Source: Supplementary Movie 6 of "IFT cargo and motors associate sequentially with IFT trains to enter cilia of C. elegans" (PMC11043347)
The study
The authors image single fluorescent motor and cargo proteins in chemosensory cilia of living, levamisole-sedated young adult worms, to see how they get from the dendrite into the cilium. They use small-window illumination (SWIM): a strong laser bleaches only a small region, so that unbleached molecules entering it can be seen one by one.

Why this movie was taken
Most of the work is on the PHA/PHB cilia in the tail. This movie looks at another set, an amphid cilia bundle. IFT dynein is labelled with eGFP (XBX-1::eGFP), shown in grey; no mutation is mentioned. Left: still projection (labelled average; the legend says maximum intensity). Centre: ensemble signal at 1% laser intensity. Right: the same cilia with SWIM at maximal laser intensity, for single molecules. Background autofluorescence is said to be higher outside the tail cilia. A clock in seconds is printed; frame interval and scale bar length are not known here.

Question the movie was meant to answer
How do individual IFT-dynein molecules behave in and around amphid cilia, and is it comparable to the tail cilia?

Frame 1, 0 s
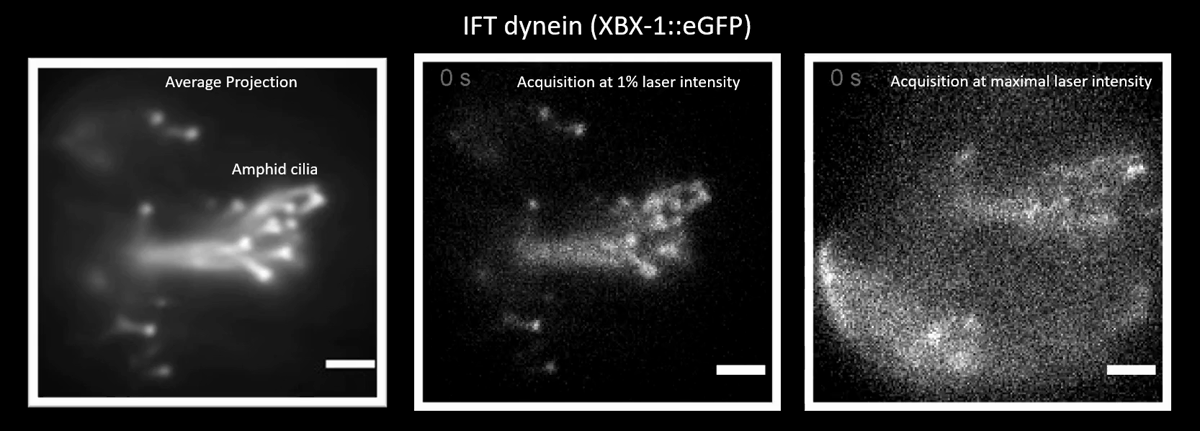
The amphid is the main chemosensory organ of the worm's head: a bundle of neurons, each sending a dendrite to the nose and ending in a cilium. In *C. elegans* cilia, kinesin-II and OSM-3 carry IFT trains toward the tip, with IFT dynein as inactive cargo; dynein then powers the return. XBX-1 is its light intermediate chain, so eGFP marks the motor whether it is working, riding or waiting.

At low laser intensity, dynein concentrates in staggered spots, probably the ciliary bases where dendrites end and trains assemble. From these, fainter signal converges into a common shaft, as expected for cilia packed into the amphid channel, which puts the nose tip to the left. Isolated spots with short extensions are probably cilia of other head sensory neurons.

Under maximal laser, the bundle is weaker and broken up, with brighter signal near some bases, so ensemble dynein and single molecules cannot yet be separated. The broad curved glow beside it is probably autofluorescence of the nose tissue or cuticle; the bright patches within it could be autofluorescence or dynein in other cilia. As labelled motors bleach, molecules arriving from unexposed dendrite should reveal whether they diffuse, pause at the base or enter directed transport. One frame shows no motion.

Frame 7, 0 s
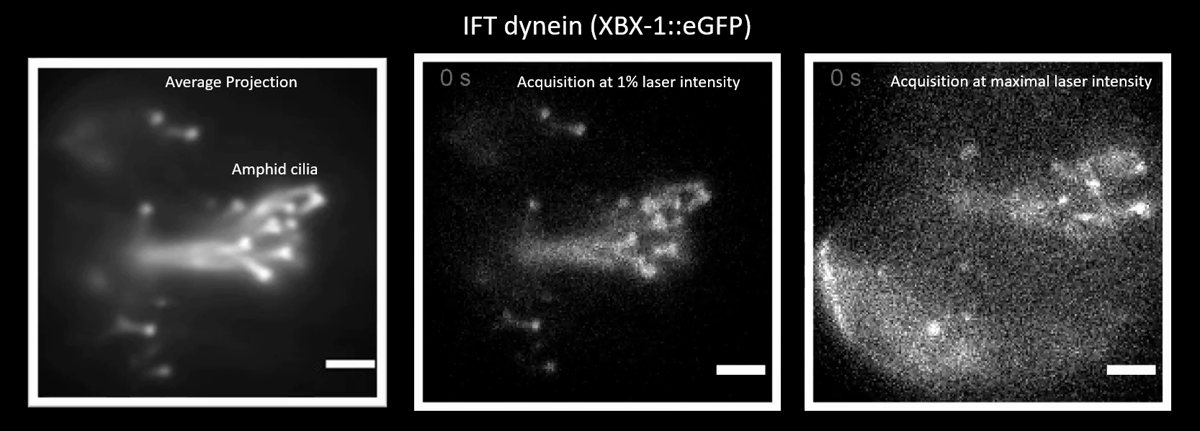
IFT dynein now stands out as discrete spots around the ciliary bases, while the packed shaft stays a faint haze. Several spots keep their places relative to one another for more than one frame, apart from a small shift shared with the surrounding tissue, so the dynein in them is probably held or slowed at the bases. Ongoing bleaching would thin the ensemble and make such spots visible, but arrival of fresh molecules from the dendrite is also possible; nothing shows whether each is one motor or a few. The clock still reads 0 s, and I can follow no directed run.

At low laser intensity, dynein keeps its distribution, so the larger pool looks stable. The curved nose signal flares and fades, probably through slight head movement or focus, not transport. The bright patch within it has a fainter companion on its dendritic side, and this companion lies roughly where low-laser dynein marks the isolated base farthest from the bundle. Dynein in a head sensory cilium is therefore at least as likely as autofluorescence for this pair, although the patch itself has no clear low-laser counterpart.

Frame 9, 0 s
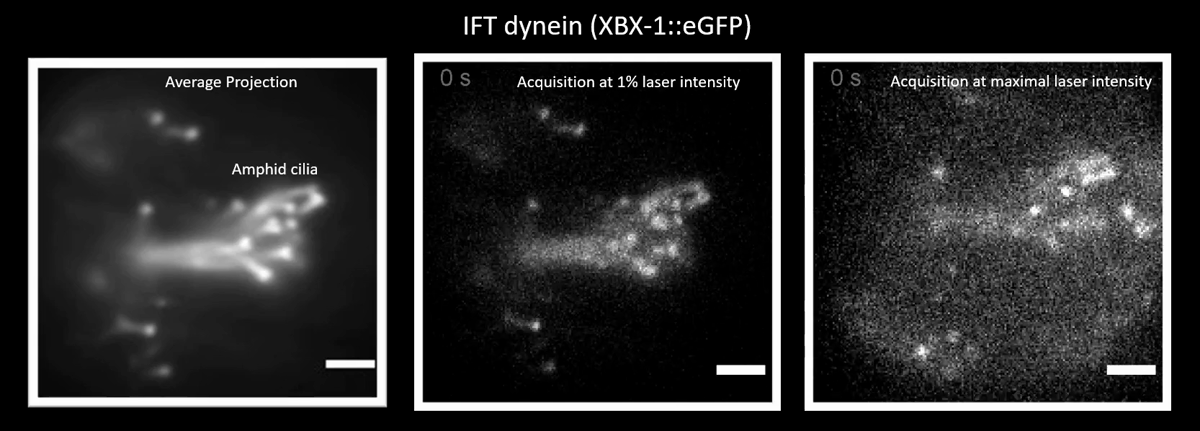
The head itself moves here, carrying the amphid bundle with it; levamisole has probably not stilled it fully. Under maximal laser, dynein spots at the bases, the faint shaft and an isolated spot beside it all shift toward the nose. That is the anterograde direction, but spots outside the bundle are displaced too, more sideways than forward, so tissue rotating or deforming explains this better than motors carrying dynein. The curved nose glow fades at the same time, as it would if tissue left focus or the illuminated region.

The base spots largely keep their spacing, which still favours dynein held there. The bright pair at the dendritic side could be newly arrived molecules or bases brought into view. Faint spots among the isolated head cilia roughly match low-laser positions, so some probably are dynein, though the brightest patch still lacks a clear match. Low-laser dynein is essentially unchanged, and no directed run is resolved.

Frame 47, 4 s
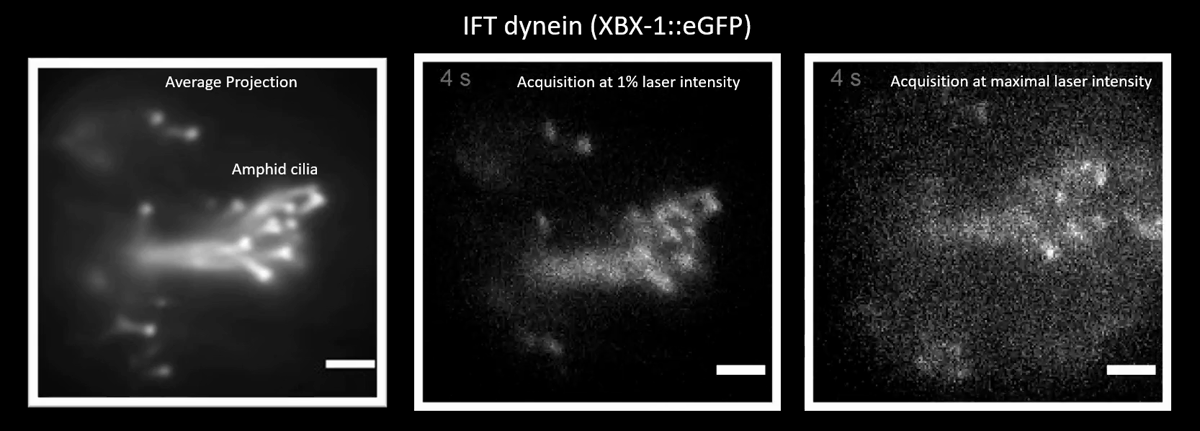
Dynein keeps changing its places of rest in and around the bundle, as expected if bleached motors are replaced by fresh ones. Under maximal laser, discrete spots brighten and fade among the ciliary bases over 1–3 s while others stay lit. More spots come and go on the dendritic side, beyond any base visible at low laser, and they change position far more than the base spots do, which favours mobile dendritic dynein over bases brought into view. On the bundle's far side from the nose glow, a spot at an isolated cilium's base stays lit from 1 s to about 4.5 s, probably dynein captured there. The bright patch and its companion persist as a fixed pair, as held dynein would.

At low laser the base pool keeps its pattern, but IFT is running: faint dynein trains move steadily away from the bases along the outer cilia, at about 0.4 µm/s if the scale bar is 2 µm. This is anterograde transport, with dynein as cargo. By 4 s bundle and isolated cilia have shifted and blurred together, so the head moved. The maximal-laser view shows no matching jump, so the recordings were probably made at different times. There the shaft stays hazy, and I cannot link spots into a directed run.

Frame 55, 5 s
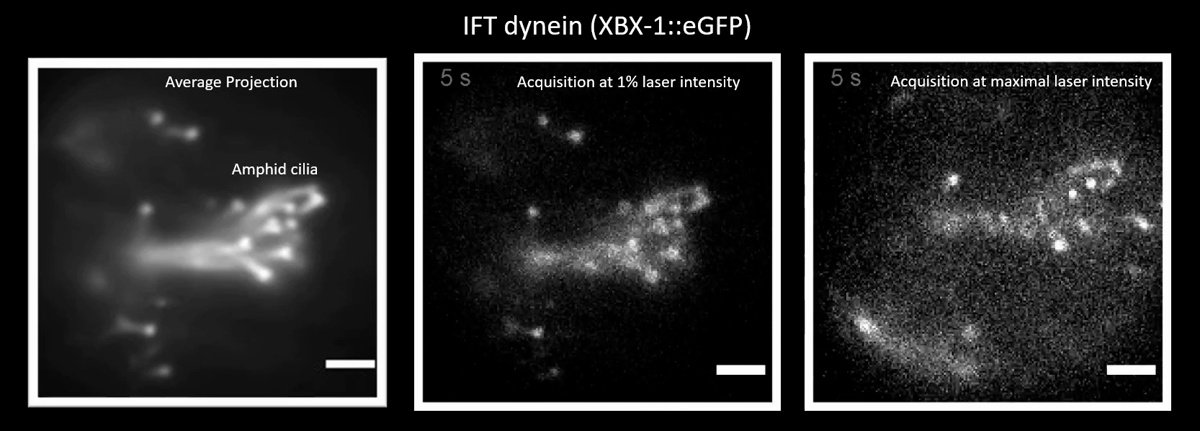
Dynein remains held at the ciliary bases while the head rocks in and out of focus. Under maximal laser, the spot at one outer base stays bright throughout, moving only with the tissue, so that dynein is anchored or slowly exchanging. By 5 s other base spots sharpen and a compact spot stands out on the dendritic side, consistent with incoming dynein. Faint puncta also emerge along the shaft, perhaps single motors inside cilia, but they cannot be followed as runs.

The isolated cilium beside the shaft is faint, then elongated, then compact and bright, just as the curved nose glow returns. Refocusing explains this joint change better than dynein arriving everywhere at once, so my earlier reading of brightening and dimming as capture and turnover was too confident. The brightest part of the glow now lies further nose-ward than the patch seen at 0 s, so it is a different structure, probably autofluorescent nose tissue. A second spot within the glow sits where the isolated base farthest from the bundle is expected and is more likely dynein.

Low-laser dynein blurs and resharpens with its base pattern intact, so the pool has not redistributed.

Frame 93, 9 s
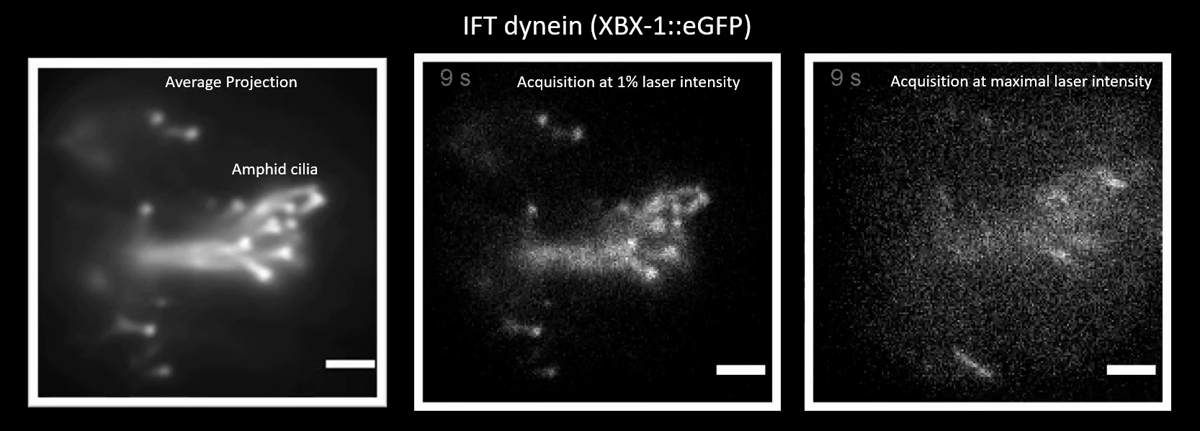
IFT dynein makes a directed run into an outer amphid cilium, the first I can follow. Under maximal laser, a spot about 1 µm nose-ward of the outermost base sets off at about 7 s and moves steadily along the cilium until 9 s, at about 0.6 µm/s if the scale bar is 2 µm, while the bases behind it stay in place. The direction is anterograde, so this dynein is probably cargo on a train; kinesin-II is the import motor in this part of the cilium (PMC5331336).

As the nose glow fades, the isolated pair reappears and keeps its spacing for about 3 s, the brighter spot on the dendritic side. That spot matches a low-laser isolated base; its nose-ward partner is probably dynein further out along the same cilium or in a neighbour. I see no transfer between them.

The most lateral amphid base on the nose-glow side dims after about 6 s while this pair stays lit, so that dynein bleached, left or went out of focus. Other bases brighten later, consistent with exchange.

At 9 s the amphid spots and the isolated signal smear in the same direction, across the pair's axis: the head probably moved during exposure, and the streak is not an IFT run. Low-laser dynein keeps its base pool.

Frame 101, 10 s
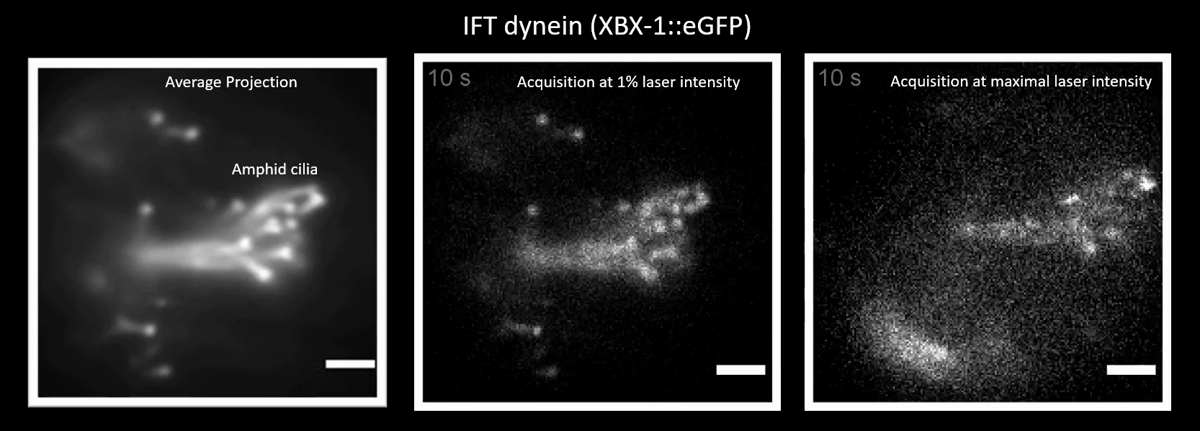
The worm's head moves again, bringing the amphid bundle back into focus with dynein still concentrated at its ciliary bases. Under maximal laser, the isolated-cilium streak contracts to a compact spot before 10 s, supporting motion blur rather than an IFT run. A matching spot appears briefly among the isolated cilia on the bundle's other side. By 10 s both are lost, while the curved nose glow returns and the amphid bases sharpen, the most dendritic-side one brightest. Such a joint exchange probably means that the head tilted or changed depth, not that dynein left some cilia and entered others.

Base dynein is thus visible after about 10 s of strong illumination, through incomplete bleaching, replacement from the dendrite, or both. My reading of later base brightening as exchange was too strong, since refocusing could explain it.

The shaft now resolves into several puncta, probably dynein inside the packed cilia, but their direction cannot be read from one sharp view. Low-laser dynein keeps its pattern.

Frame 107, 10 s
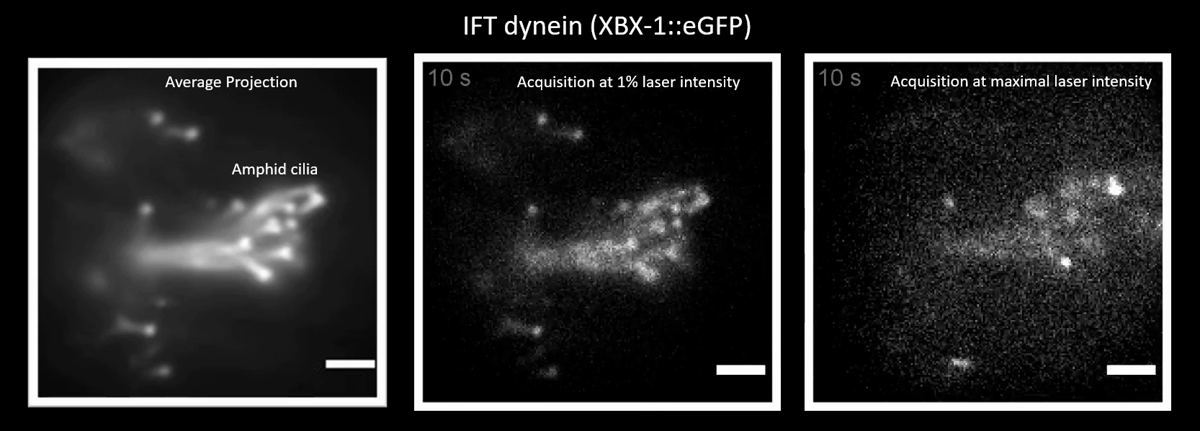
The head rocks back, returning the isolated sensory cilia to focus with dynein still at their bases. Within this one clock second, under maximal laser, the two brightest amphid base spots slide together toward the nose, the nose glow fades, and spots appear on either side of the shaft. All four now match base positions in the low-laser view after roughly one shared displacement. This supports dynein at fixed ciliary bases carried by tissue, not motors running, and confirms that their loss moments ago was tilt or defocus. The isolated spot on the nose-glow side is elongated along the cilium axis, probably base dynein plus a short stretch of cilium, or slight blur.

One inner amphid base sharpens into a compact point, so some of its dynein remains unbleached or has been replaced. The shaft puncta dissolve into haze, so I cannot tell whether they were single motors. Some signal enters from the dendritic side, but it shifts with the head. Low-laser dynein is unchanged.

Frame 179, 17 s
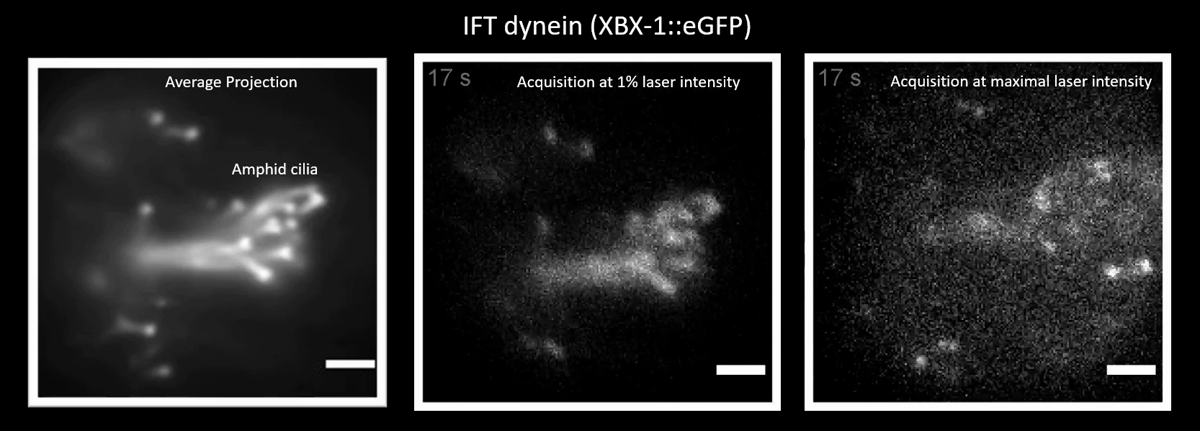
IFT dynein is held at one base while another motor makes an anterograde run in the outer cilium. Under maximal laser, a compact spot near where the amphid bases merge into the shaft stays lit from about 12 to 15 s, drifting only slightly. An inner base spot seen at 12 s has faded by 14 s while these others stay sharp, so bleaching or departure explains its loss better than defocus, though slight tilt remains possible.

At 16 s a different compact spot appears part-way along the outer cilium and advances toward the shaft in every view to 17 s, at about 0.5 µm/s if the scale bar is 2 µm. Neighbouring bases do not move with it, so this is probably dynein carried by a kinesin-driven train, not head movement.

The isolated pair recurs with little change in spacing, supporting held dynein.

Bright spots lie well to the dendritic side from 11 s and again from about 14 to 17 s. No low-laser base matches them, and they shift by up to a micrometre between views while the bases stay put. This favours mobile dynein in dendrites over a fixed autofluorescent structure.

Low-laser dynein keeps its base pool until the head shifts at 17 s.

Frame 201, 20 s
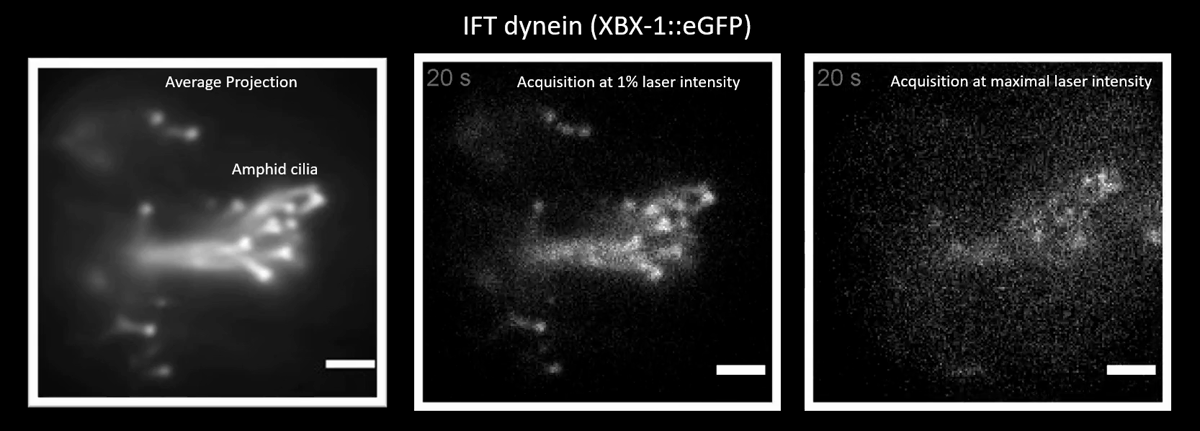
IFT dynein persists at its bases without clear net loss, while the run begun at 16 s comes to an end. Under maximal laser, the advancing spot nears the place where the outer cilium joins the shaft by about 18 s and then fades, probably by bleaching or by merging with the shaft haze. The outermost amphid bases keep discrete spots to 20 s. The haze drops only when the head shifts at 20 s, so that dimming says little about bleaching.

In the isolated pair, the nose-ward spot holds its place to just before 20 s. Its dendritic-side partner flickers, bright at 18 s, weaker at 19 s and bright again, before both vanish together with the head shift. Dynein at both sites is probably held. A fainter spot between them at 18 s could be dynein along the cilium, but shows no clear direction.

On the dendritic side, the paired spots separate between 17 and 18 s: within about 0.2 s the inner one lies over a micrometre closer to the bases while its partner and the bundle barely move. That is too fast for IFT, so diffusion, or one spot replacing another, is more likely than directed delivery.

At low laser, the base pool persists, and a bead beyond one isolated base at 20 s may be an IFT train.

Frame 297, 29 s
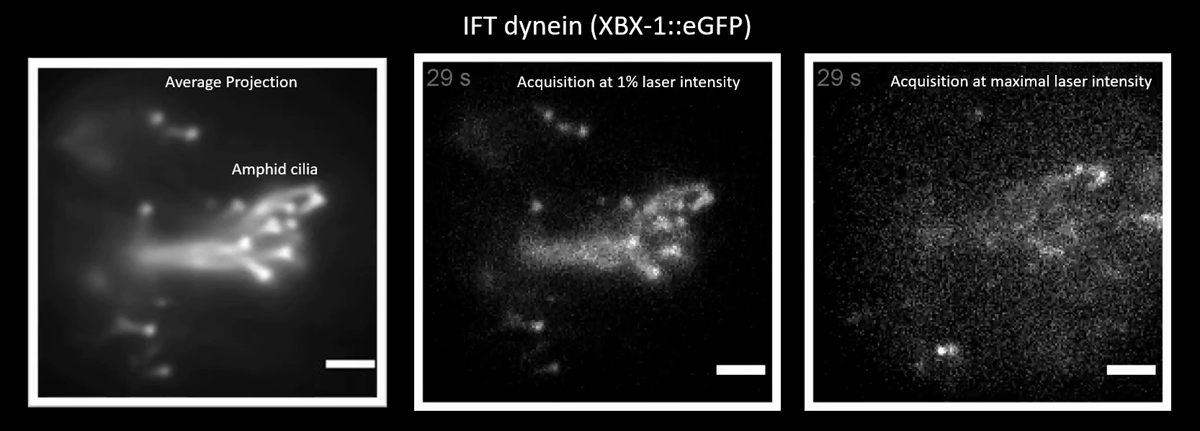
IFT dynein still reappears at ciliary bases after almost 30 s of strong light. Under maximal laser, compact spots sharpen at the outer amphid bases at 24, 26 and 29 s. Near the isolated cilia, the nose-ward site of the pair is lit at 24 and 26 s; by 29 s it is dim, and its dendritic-side base is bright with a second spot just beside it. These are two sites changing in turn, not one site staying lit. The head shifts at 22–23 s and again at about 28 s, so refocusing contributes; fresh motors filling bleached sites probably do too.

On the dendritic side, a large bright patch at 24 s becomes several weaker spots at 26 s, then an elongated signal at 29 s. This changing form favours dynein in dendrites over one fixed autofluorescent structure, though tilt could alter it as well.

Low-laser dynein keeps its base pool, and an IFT train leaves it in an isolated cilium: from about 27 s a bright bead separates from the dendritic-side base and moves slowly nose-ward, reaching mid-cilium by 29 s. This is anterograde transport, with dynein carried outward from the base.

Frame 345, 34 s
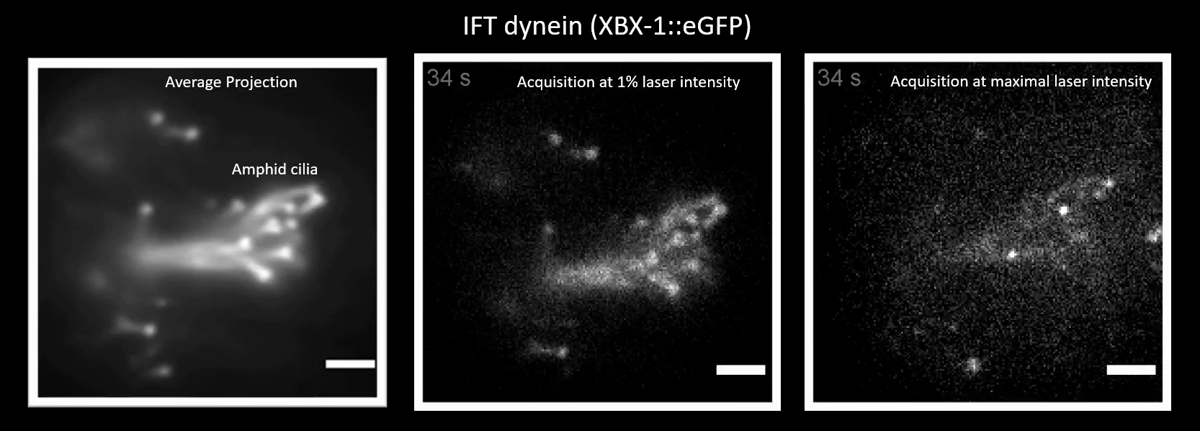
IFT dynein makes directed runs in both directions, while the outermost amphid base stays fixed. Under maximal laser, a spot about 1 µm nose-ward of that base waits for roughly a second, then from 30 to 32 s moves steadily along the outer cilium at about 0.7 µm/s if the scale bar is 2 µm, becoming faint by 33 s. This is what entry should look like: dynein paused near the base, then carried inward on an anterograde train.

From 31 to 33 s another spot travels the other way down the shaft, visible in every view, at about 0.8 µm/s, and stops where the cilia fan out toward their bases. There dynein is probably the working motor. In tail cilia retrograde dynein is faster along the shaft and also slows near the base (PMC5331336).

On the dendritic side, a bright spot approaches an inner base in uneven steps from 30 to 31 s; a spot lights at that base between 31 and 32 s, is joined by another and fades. Diffusion followed by capture fits, although the last step is a jump. Another inner site lit at 31 s is bright again at 34 s, as repeated capture would produce.

Low-laser dynein keeps its pool, shifting only with the head at 34 s.

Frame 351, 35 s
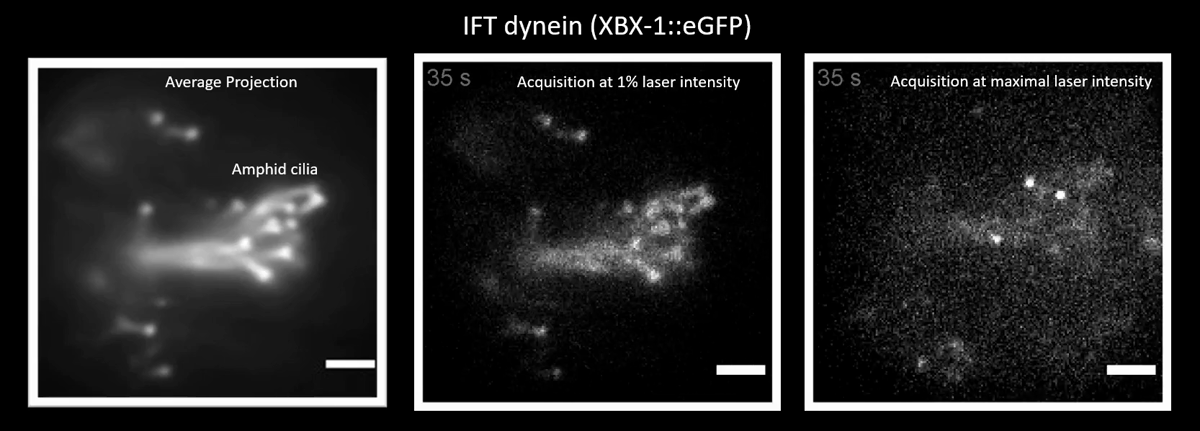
IFT dynein stays held at one inner amphid base while dynein at other sites changes within a second. Under maximal laser, the inner spot stays bright and moves only with the drifting head. A new bright spot appears abruptly at 35 s, where low-laser dynein marks the most nose-ward base on that flank. No approach is visible, so a motor probably diffused in and was captured, though refocusing remains possible. The outermost base fades while the inner one stays sharp, favouring bleaching or departure.

The shaft spot that arrived by retrograde transport dims, then a spot lies about 0.6 µm nose-ward within 0.2 s. Once neighbours' drift is allowed for, that is about 3 µm/s, too fast for an anterograde train. A second motor replacing the first is more likely. On the dendritic side, one signal briefly becomes two before fading, as mobile dynein would.

Base sites thus exchange abruptly, whereas motors inside cilia move smoothly. Low-laser dynein drifts with the head, its base pool intact.

